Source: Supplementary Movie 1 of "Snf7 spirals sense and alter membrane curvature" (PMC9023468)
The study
The authors use high-speed atomic force microscopy (HS-AFM), which scans surface height with a fine tip, to study how the yeast ESCRT-III protein Snf7 assembles on lipid membranes laid on flat, undulated or soft supports.

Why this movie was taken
It is part of setting up the undulated support, before any protein is added. There are no cells and no Snf7. The support is a silicon dioxide calibration grid with a regular array of rounded aluminium bumps, about 150 nm apart and about 35 nm high. Small unilamellar vesicles of synthetic lipid (DOPC/DOPS, 6:4) are supplied in the imaging solution. There is no fluorescence; grey level is taken to show height, brighter being higher. Left panel: height image with the bumps. Right panel: apparently the same field with the bump pattern subtracted (the file does not label it). Printed clock 0 to 260 s, 131 frames, so about 2 s apart; its zero may differ from that of the paper's figure. Scale bar 100 nm.

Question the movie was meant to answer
What happens to the lipid material on the bumpy surface over time, and does it differ between the bumps and the areas between them?

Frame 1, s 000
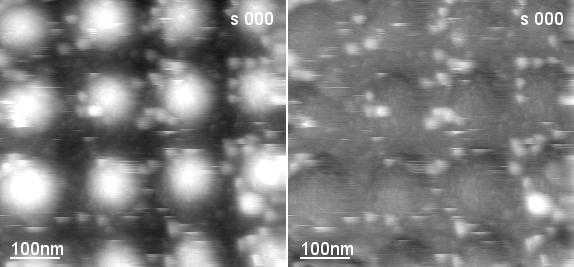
The system is a synthetic membrane about to be built on a corrugated support: small unilamellar vesicles, each a closed DOPC/DOPS bilayer, meet a silica grid studded with aluminium bumps. On flat silica, such vesicles are known to adhere, flatten, rupture and spread into a supported bilayer once adhesion outweighs the cost of bending and tearing the membrane; the negative charge of DOPS can slow this. Here curvature and chemistry may both matter, because a bilayer must bend over each bump and through the valley around it, and oxidised aluminium often ruptures vesicles less readily than silica. The movie asks whether lipid accumulates and spreads equally on bumps and between them, before Snf7 is offered this landscape.

At clock zero, lipid seems already to have reached the surface as discrete particles, probably intact adsorbed vesicles. Most stand about 20–30 nm wide, singly or in small clusters, and one is clearly larger; tip broadening inflates these widths. They sit mainly on bump flanks and in the valleys, leaving most crests clear. Two lower, smooth discs differ from them: one about 45 nm wide next to the large particle on the third row's fourth bump, and a fainter one above the second row's first bump. These may be flattened vesicles or small bilayer patches already formed. Short streaks suggest some vesicles are loosely held and move during scanning. No broad sheet is present, so the smooth background could be bare support or an already continuous membrane; height contrast alone cannot yet distinguish them.

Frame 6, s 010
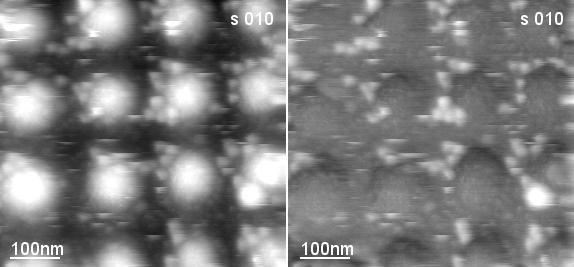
Vesicle adsorption is slightly outpacing loss: over these 10 s a few more discrete particles collect on the surface, and one may already have collapsed. New lipid mostly joins existing groups at the feet and flanks of bumps. Beside the central bump of the second row, a loose arc of particles is replaced by a compact cluster between 2 and 6 s and then holds its place, as does a group gathering by the bump below. Crests and much of the open valley floor stay clear. A vesicle at a bump's foot can touch both slope and floor, and this extra contact probably holds it better than a convex crest does. However, the clusters favour the same side of many bumps, so the scanning tip may be sweeping weakly held vesicles there.

Some contacts are brief: a tall object above the third row's third bump at 8 s is gone by 10 s, and a low, smooth disc about 20 nm wide, absent at 6 s, lies at the edge of its place. The vesicle may have ruptured and left a little bilayer, although detachment and a separate small arrival would look alike. The large particle persists, so adhesion alone has not ruptured it.

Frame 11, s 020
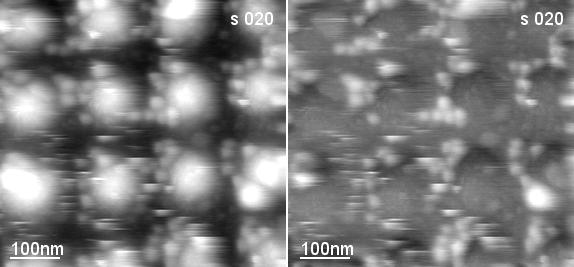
Vesicles are still collecting faster than they leave, and they now pack against one another as well as against the bumps. In the second row, a sparse group at the foot of the second bump gains particles by 14 s, becomes a compact cluster by 16 s and then holds. The pair just below it shrinks to a single particle over the same few seconds, so one vesicle may have moved up to join the cluster, although loss and separate arrival would look alike. The trio beside the central bump also gains a neighbour. Groups thus grow in steps and then settle, probably because each new vesicle finds more contact in the crowded foot region.

By 20 s, more streaks cross the valleys and bottom row, suggesting more loosely held, mobile vesicles, or stronger tip disturbance. Tall objects also appear on two bumps, one near a crest, but whether they stay is unknown. The large particle remains intact and no broad sheet advances. The low disc in the valley nevertheless persists and widens to about 35 nm, and a similar disc about 50 nm wide appears on the top row's first bump by 14 s, so a few vesicles have probably flattened or ruptured already.

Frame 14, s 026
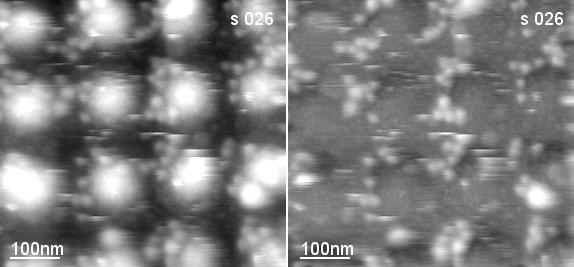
Vesicles continue to settle in the crowded feet of the bumps, while small ones caught in the open valley or high on a bump often fail to stay. Where the bottom-row second bump showed only streaks at 20 s, a single large particle stands by 22 s and holds through 26 s, probably a mobile vesicle that found a firmer contact. A lone particle at the foot of the bump above becomes a wider pair by 24 s, and a group gathers on the upper flank of the central bump. The tall objects seen at 20 s on the top row's third bump and the third row's first bump both stay, so raised sites can hold larger vesicles.

Loss runs alongside: the tall object on the bottom-row third bump is gone by 22 s, as is a particle at the top of the second-row second bump. The outermost member of the trio's group is reduced to a streak at 26 s while its inner neighbours stay, which fits neighbours helping to hold a vesicle, though tip sweeping could also free it. A new streaky object near a crest at 26 s is too recent to judge. The large particle remains, and the few low discs persist without spreading into a sheet.

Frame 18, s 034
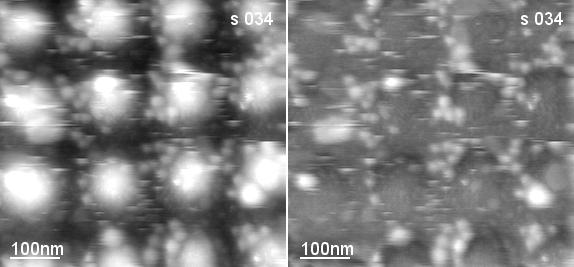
Larger vesicles are now landing as well as small ones; one stays whole while another probably ruptures within this interval. At 28 s a broad, smooth body about 75 nm across appears whole on the lower flank of the second row's first bump and remains through 34 s. The particles beside it stay in place, so it probably arrived from solution as one large vesicle rather than forming by local fusion. It stands lower than the earlier large particle, perhaps because adhesion has flattened it, but its edge does not advance as a spreading bilayer would. Small vesicles gather in the valley next to it.

The large object that had held on the top row's third bump is gone at 34 s, and a low, smooth layer already lies in its place, which suggests that the vesicle opened into bilayer rather than detaching. Material also thickens in the gap below it. Crests seem less secure for small vesicles: the streaky object near a third-row crest at 26 s is gone by 30 s, although a tall particle near the top of the next second-row bump, first seen at 32 s, is still there at 34 s. The trio by the central bump holds firm.

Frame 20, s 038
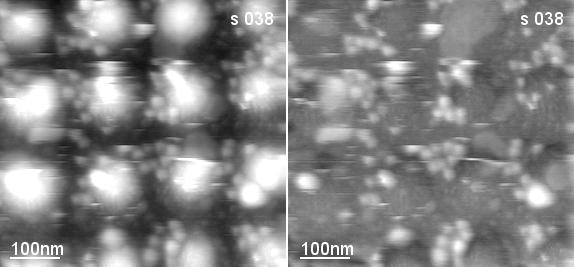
Vesicles now give rise to the first broad sheet of supported bilayer. A thin, smooth sheet with a clear edge covers most of the top row's third bump by 36 s and extends into the gap below by 38 s, as the thick material there shrinks to a remnant at its lower end. This suggests that lipid from collapsing vesicles feeds the sheet, including the large object lost from that bump at 34 s. The sheet crosses the crest, so this bilayer can bend over a bump. Its step is only about 5 nm if the bumps are 35 nm high, close to the 4.6–7.0 nm measured for DOPC bilayers by force spectroscopy (PMC3588056). One bilayer on mostly bare support is therefore the simplest reading, although a second bilayer on a first is possible.

The small smooth patch in the valley above the third-row third bump widens to about 65 nm, and a narrow strip becomes distinct on the near flank of the bump above. The broad vesicle on the second row's first bump turns streaky, then appears as two bodies, perhaps deforming or breaking up under the tip. The trio of small vesicles stays intact, so rupture is selective, possibly favouring larger vesicles.

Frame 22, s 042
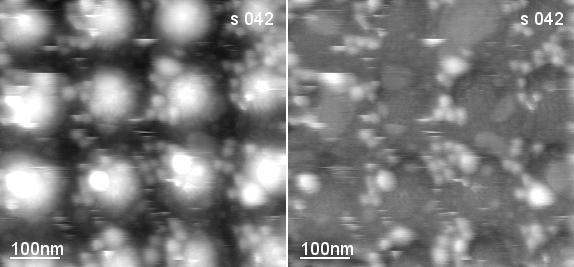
Vesicles are now rupturing at several separate sites, each leaving a small island of probable bilayer rather than feeding one advancing front. On the second row's second bump, the tall, unsteady object near the top at 38 s is gone by 40 s. A thin, smooth patch about 50 nm wide lies in its place and persists at 42 s. That is roughly the membrane area of one 25 nm vesicle, so a single small vesicle could supply it, which weakens my suggestion that rupture favours larger ones.

On the first bump of that row, the broad vesicle flattens into a low sheet by 42 s, with tall streaky remnants at its margins. It was therefore probably rupturing in stages rather than simply breaking up under the tip. The top-row sheet barely grows, as expected if each patch is limited by its vesicle's lipid.

The trio's cluster stays intact, while compact vesicles settle on the flanks of two bumps.

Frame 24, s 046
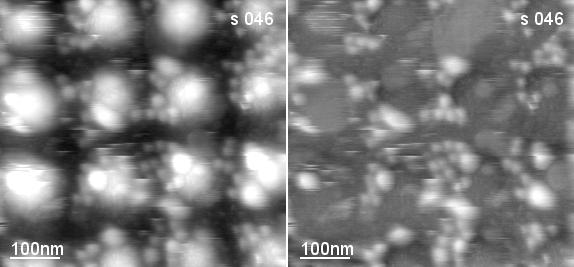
A burst of larger vesicles reaches the lower flanks and feet of the bumps, and these move before they settle. At 44 s, tall, streaky objects cross three neighbouring bumps. By 46 s an elongated body rests on the lower flank of the second row's second bump, beside its bilayer patch, and others lie at the lower feet of the third row's second and third bumps. The object near the crest of that second bump is gone as a body appears on the side facing the third bump. It may have slid down to firmer contact, though detachment and a separate arrival would look alike. Their elongated outlines could mean vesicles stretched by adhesion, adjoining vesicles or tip drag.

A compact body also stays on the third row's fourth bump, and the trio's group gains a neighbour. On the second row's first bump, the low sheet is clearer as the tall remnant above it shrinks, supporting staged rupture. Small discs of sheet height now also lie near the crests of that row's third and fourth bumps, so convex tops can hold small bilayer islands. Existing patches persist without spreading widely, so delivery still outpaces conversion to bilayer.

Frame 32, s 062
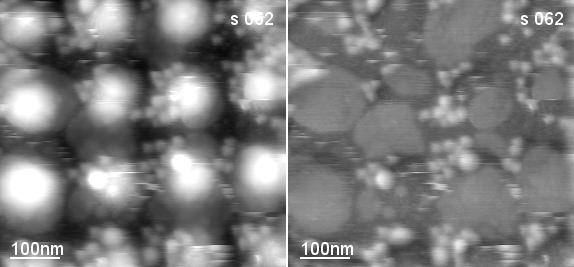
The balance has shifted from delivery to conversion: larger vesicles are rupturing in bursts into bilayer. On the second row's second bump, the elongated body is gone by 48 s as a smooth sheet appears in the valley beside it. By 52 s, broad sheets also cover the first bumps of the second and third rows, replacing tall material. By 62 s, two more replace large bodies on the third row's third and fourth bumps, including the large particle that had resisted since the start. Most large sheets appear within seconds and then barely grow, as expected if each vesicle's lipid is limited. A sheet 150 nm wide needs roughly the membrane of one 75 nm vesicle.

These sheets cross crests and valley floor alike: at 62 s membrane covers about half of the crest area and about a third of the valleys, so neither stops a bilayer spreading. The first merger is also visible, as the crest disc and flank strip on the second row's third bump become one patch by 58 s; the fourth bump's disc widens by 62 s. Most other neighbouring sheets nearly touch but keep a boundary. The trio and many small clusters stay intact, reviving my suggestion that larger vesicles rupture more readily, although one large particle persists beside the third bump's new sheet. That sheet displaces or absorbs some small neighbours.

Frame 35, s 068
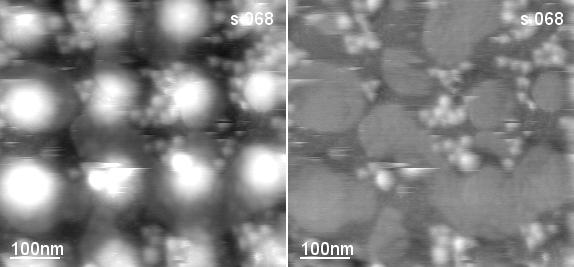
Bilayer patches are now growing mainly by joining and by taking up new vesicles, no longer only as isolated islands. The sheets over the third row's third and fourth bumps become continuous across the valley by 66 s, after the particles between them disappear by 64 s. By 68 s the central valley sheet extends along its diagonal and reaches this joined sheet, and the third row's first sheet takes in a small patch beside it. Merging removes exposed bilayer edge, which is energetically costly, and fluid DOPC/DOPS lets the joined sheet relax.

Vesicles touching a patch edge also seem to rupture into it. A body meets the upper edge of the second bump's patch in the second row at 66 s, and by 68 s the patch extends into that place. The long-lived large body beside the first bump's sheet likewise gives way at 68 s to smooth membrane, leaving a streaky remnant. On other silica supports, patches are thought to spread as their unfavourable edges interact with adsorbed vesicles (PMC11869362); tip force could also help.

A fresh patch appears above the bottom row's second bump by 66 s. Small clusters and the large particle by the third-row third bump stay intact, so edge contact alone does not guarantee rupture.

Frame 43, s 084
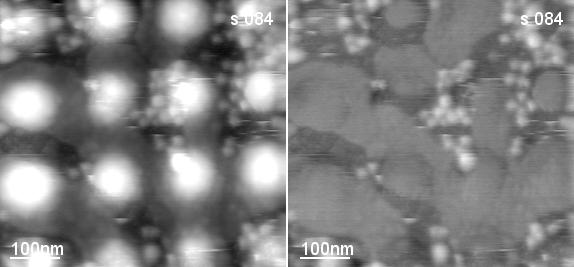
Coalescence now dominates: separate bilayer islands are becoming a connected sheet across bumps and valleys. The second-row third bump's patch joins the small valley patch below it by 74 s, and their outline smooths into one elongated sheet, as line tension along exposed edges would predict. This sheet then joins the third-row sheet beneath it at 84 s, as the low gap between them fills. The sheet over the third row's first bump reaches the patch above the bottom-row second bump by 78 s and is broadly continuous with it by 82 s. Between 82 and 84 s, the second row's first sheet fuses with the central valley sheet, closing the narrow boundary I noted earlier. Joining takes seconds once gaps are bridged, so lipid supply probably limits the wait.

Rupturing vesicles still feed this growth. A new patch appears on the top row's second bump by 72 s. On the third row's second bump, the unsteady body disappears by 74 s as membrane spreads beside it, and the large neighbouring particle shrinks to small remnants by 84 s. At 82 s, several vesicles by the bottom row's third bump vanish as the main sheet spreads over it. The trio's cluster persists even beside sheet edges, so small vesicles remain the more resistant, and low, rough gaps still look like uncovered support.

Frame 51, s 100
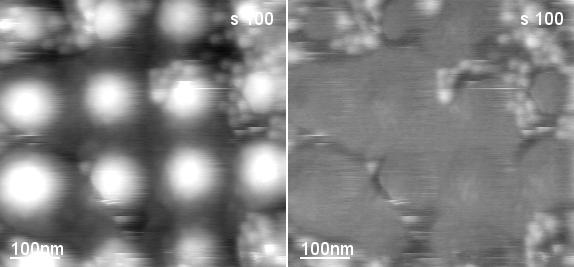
The bilayer is now consuming small vesicles at its edges, so coalescence produces one broad sheet spanning several bumps and valleys. Beside the second row's third bump, most of the lower cluster disappears between 86 and 90 s and smooth membrane fills its place, closing the last gap between that bump's patch and the central sheet. A 25 nm vesicle holds enough lipid for a patch about 50 nm wide, so the lost vesicles could plausibly supply this growth, though some may have been displaced. This qualifies my view that small vesicles resist rupture even at edges: their resistance often only delays it.

The second bump's patch begins to join its neighbours by 88 s, and the low wedge left between them fills by 92 s; the top-row sheet fuses with the main one by 98 s. The gaps flanking the third row's second bump narrow more gradually, leaving a thin crescent by 100 s. Bumps and valleys are both covered, so contact with an edge now seems to matter more than local shape. Vesicles persist on the third bump's upper flank and around the fourth, where low gaps remain.

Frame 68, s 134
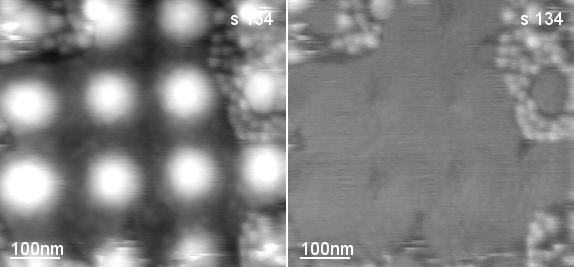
The central bilayer has healed its internal seams into one continuous sheet, and growth then slows against the vesicle clusters left at its margins. Most of the change comes by 112 s: the vesicle arc on the second row's third bump is partly lost by 106 s, then membrane replaces it, while the crescent beside the third row's second bump closes. The rim around the top row's second patch also vanishes at 108 s, joining it to the sheet. Rupturing vesicles probably supplied the missing lipid, and edge tension favoured closure. The sheet crosses crests and valleys, and the bumps keep their relief, so it appears to follow them.

Above the third bump, unsteady vesicles give way to a small, faintly outlined patch by 128 s, which still seems incompletely fused at 134 s. In contrast, vesicles packed around the fourth bump barely change despite touching the sheet, weakening my claim that edge contact governs rupture. Crowding may limit their flattening. The smooth crest they enclose stands close to the sheet's height and well above the low rim around it, so it is probably an isolated bilayer.

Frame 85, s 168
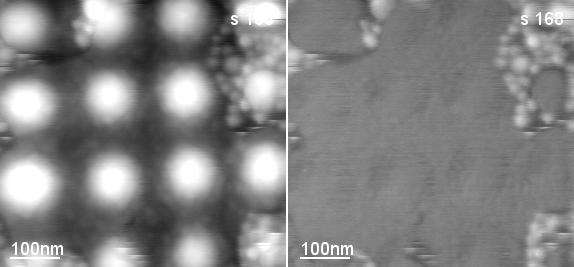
The bilayer is now eroding the vesicle clusters at its margins, and a second sheet is growing toward the first. On the top row's first bump, tall, unsteady material gives way by 152 s to a smooth sheet over the crest. By 162 s most small vesicles in the adjoining valley are gone as this sheet broadens, so they probably ruptured into it. A narrow low seam and a few vesicles still separate it from the main bilayer at 168 s.

Below the fourth bump, the vesicle arc thins from 140 s and is largely lost by 156 s, exposing a low gap that membrane then partly fills. Loss before filling suggests some vesicles detached or were swept away. These vesicles were therefore delayed, not permanently protected by crowding. The enclosed crest stays far above its low rim and only slightly below the main sheet, as expected for an isolated bilayer.

The faint outline above the third bump disappears, fitting completed fusion, while the valley gap in the bottom row shrinks only slowly.

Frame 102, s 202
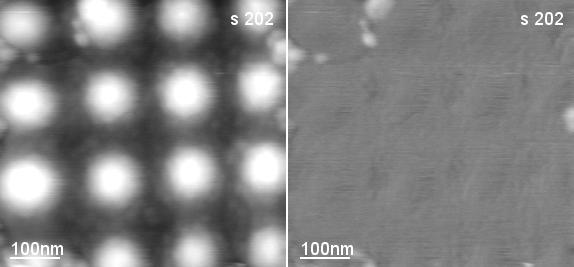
Vesicle conversion runs in two bursts, leaving an almost unbroken bilayer across bumps and valleys. Between 168 and 174 s, most of the cluster on the bottom row's fourth bump gives way to smooth membrane. The cluster around the second row's fourth bump then erodes slowly until 190 s. By 196 s its upper part and the tall body on the bump above are replaced by smooth sheet, and the lower vesicles follow by 202 s. Rupture of that tall body may have triggered the second burst, each new edge destabilising its neighbours. The enclosed crest widens from 180 s and joins the sheet without an obvious step, supporting the view that it was an isolated bilayer.

The top-left seam narrows sharply between 190 and 202 s but does not close: a thin low line and a few vesicles still mark it. The bottom valley's slit disappears by 200 s, and the hole at the side margin shrinks to a thin remnant. Fresh lipid spreading through a fluid sheet could have supplied these closures. A few vesicles persist near the seam and margins.

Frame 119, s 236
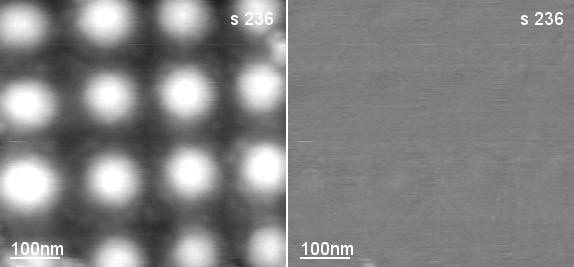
The bilayer heals its last visible seam as vesicles along it disappear, probably by rupturing into the sheet. Around the top-row second bump, the large body shrinks by 220 s, and it and its small neighbours are nearly gone by 222–224 s, leaving smooth membrane rather than a hole. The thin seam had persisted with little change until then; between 220 and 222 s it shortens to a stub by the vesicle at the field's edge. By 226 s the stub is gone, as that edge vesicle shrinks to a small remnant. Loss of the vesicles and closure of the seam thus coincide. Probably a little fresh lipid let edge tension finish the closure, though vesicle detachment or tip force may also have contributed.

Bumps and valleys now carry an apparently continuous bilayer. However, bright material at the right and lower margins of the height image is missing from the subtracted one, probably because a late frame was the reference; flatness there means "like the end state", not vesicle-free. That would make the earlier low gaps thinner than the final membrane, supporting bare support.

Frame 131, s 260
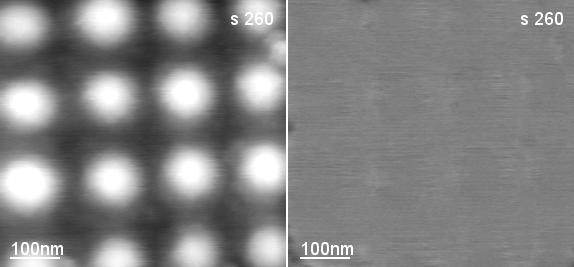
The bilayer has reached a steady state: no new patch, seam or hole develops across the bumps or valleys through 260 s. The blank difference image at 240 s identifies that frame as the subtraction reference, confirming my suspicion of a late one. The near-flat images that follow therefore show a membrane whose height has stopped changing, as expected once closure has removed its exposed edges. Faint bands beside the bumps probably reflect slight scan drift.

Only leftover lipid at the margins still changes. Material at the lower margin drops out at 244 s but a body stands there again by 246 s, so this is probably a loosely held vesicle that moves rather than a lasting loss. A small particle at the left margin is gone by 250 s, probably by rupture or detachment. The large body at the right margin remains, so an adjacent bilayer does not force every vesicle to rupture.

Lipid began mainly as vesicles on flanks and in valleys, yet the apparent end state is one sheet following both curvatures. Height alone cannot show its fluidity or exclude tiny defects already present at 240 s.

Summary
Synthetic DOPC/DOPS vesicles convert into a supported bilayer when adhesion to the support outweighs the cost of bending and tearing their membranes. From 0 to 34 s, vesicles collected faster than they left, mostly at the feet and flanks of bumps, and larger ones arrived too. A few small, low discs, probably early bilayer islands or flattened vesicles, were present from 0–14 s, and the first broad sheet formed at 34–36 s. Its step, about 5 nm, fits one bilayer. Between 46 and 62 s, larger vesicles ruptured in bursts, most leaving a sheet that then grew little, as expected if one vesicle's lipid limits its size. The first patches merged by 58 s and joining spread from about 64 s, probably because merging removes costly exposed edge, while vesicles touching the edges began to give way. By 134 s, one bilayer spanned most bumps and valleys, with packed small vesicles resisting at its margins. These clusters were largely replaced in bursts at 168–174 s and 194–202 s, and the last seam closed at 220–226 s. The sheet then held steady to 260 s, apart from leftover lipid at the margins.

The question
Lipid arrived as vesicles, formed separate bilayer patches that merged, and ended as one apparently continuous sheet. The movie answers this part clearly (34, 62, 134 and 260 s). The bump–valley comparison is answered only partly. Vesicles at first avoided crests: up to 16 s they covered only 1–2% of the area within 20 nm of a bump's centre, against 16–20% of the area 60–80 nm away. Tip sweeping could contribute. Bilayer did not share this bias: at 62 s it covered about half of the crest area and about a third of the valleys. The end state covers both while bump relief remains (260 s). With about 15 bumps, and vesicles hiding some valley floor, a small crest advantage for the sheet is not secure. Subtracting the 240 s frame makes flatness mean "like the end state", and height alone cannot prove fluidity or exclude small defects.

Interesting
First, many large vesicles ruptured by 62 s while small clusters survived much longer. Larger vesicles may gain enough adhesion area to rupture sooner, although exceptions make me only moderately sure: some small vesicles seem to have flattened early, and one large particle resisted for 60 s. Vesicles of separated sizes on the same grid would test this.

Second, clusters touching the sheet stayed almost unchanged from about 112 to 134 s, then disappeared in bursts. Crowding may limit flattening until one rupture exposes an edge that destabilises its neighbours. I have low to moderate confidence, since tip force could trigger this. Varying force and scan intervals, with unscanned areas as controls, would help.

Third, a small body on the second row's fourth bump flattened into a patch by 46 s, widened by 62 s, remained ringed by vesicles at 134 s, and later joined the sheet. It stood at sheet height above a low rim, so a crest can support an isolated bilayer while surrounding vesicles withhold lipid. I am fairly confident of the isolation, less of the cause. On silica nanowires, early patches are thought to start at the concave foot (PMC11869362), whereas here small patches appeared on crests, flanks and valley floor. Force indentation could confirm bilayer; comparing flat and bumpy silica would separate curvature from aluminium chemistry.

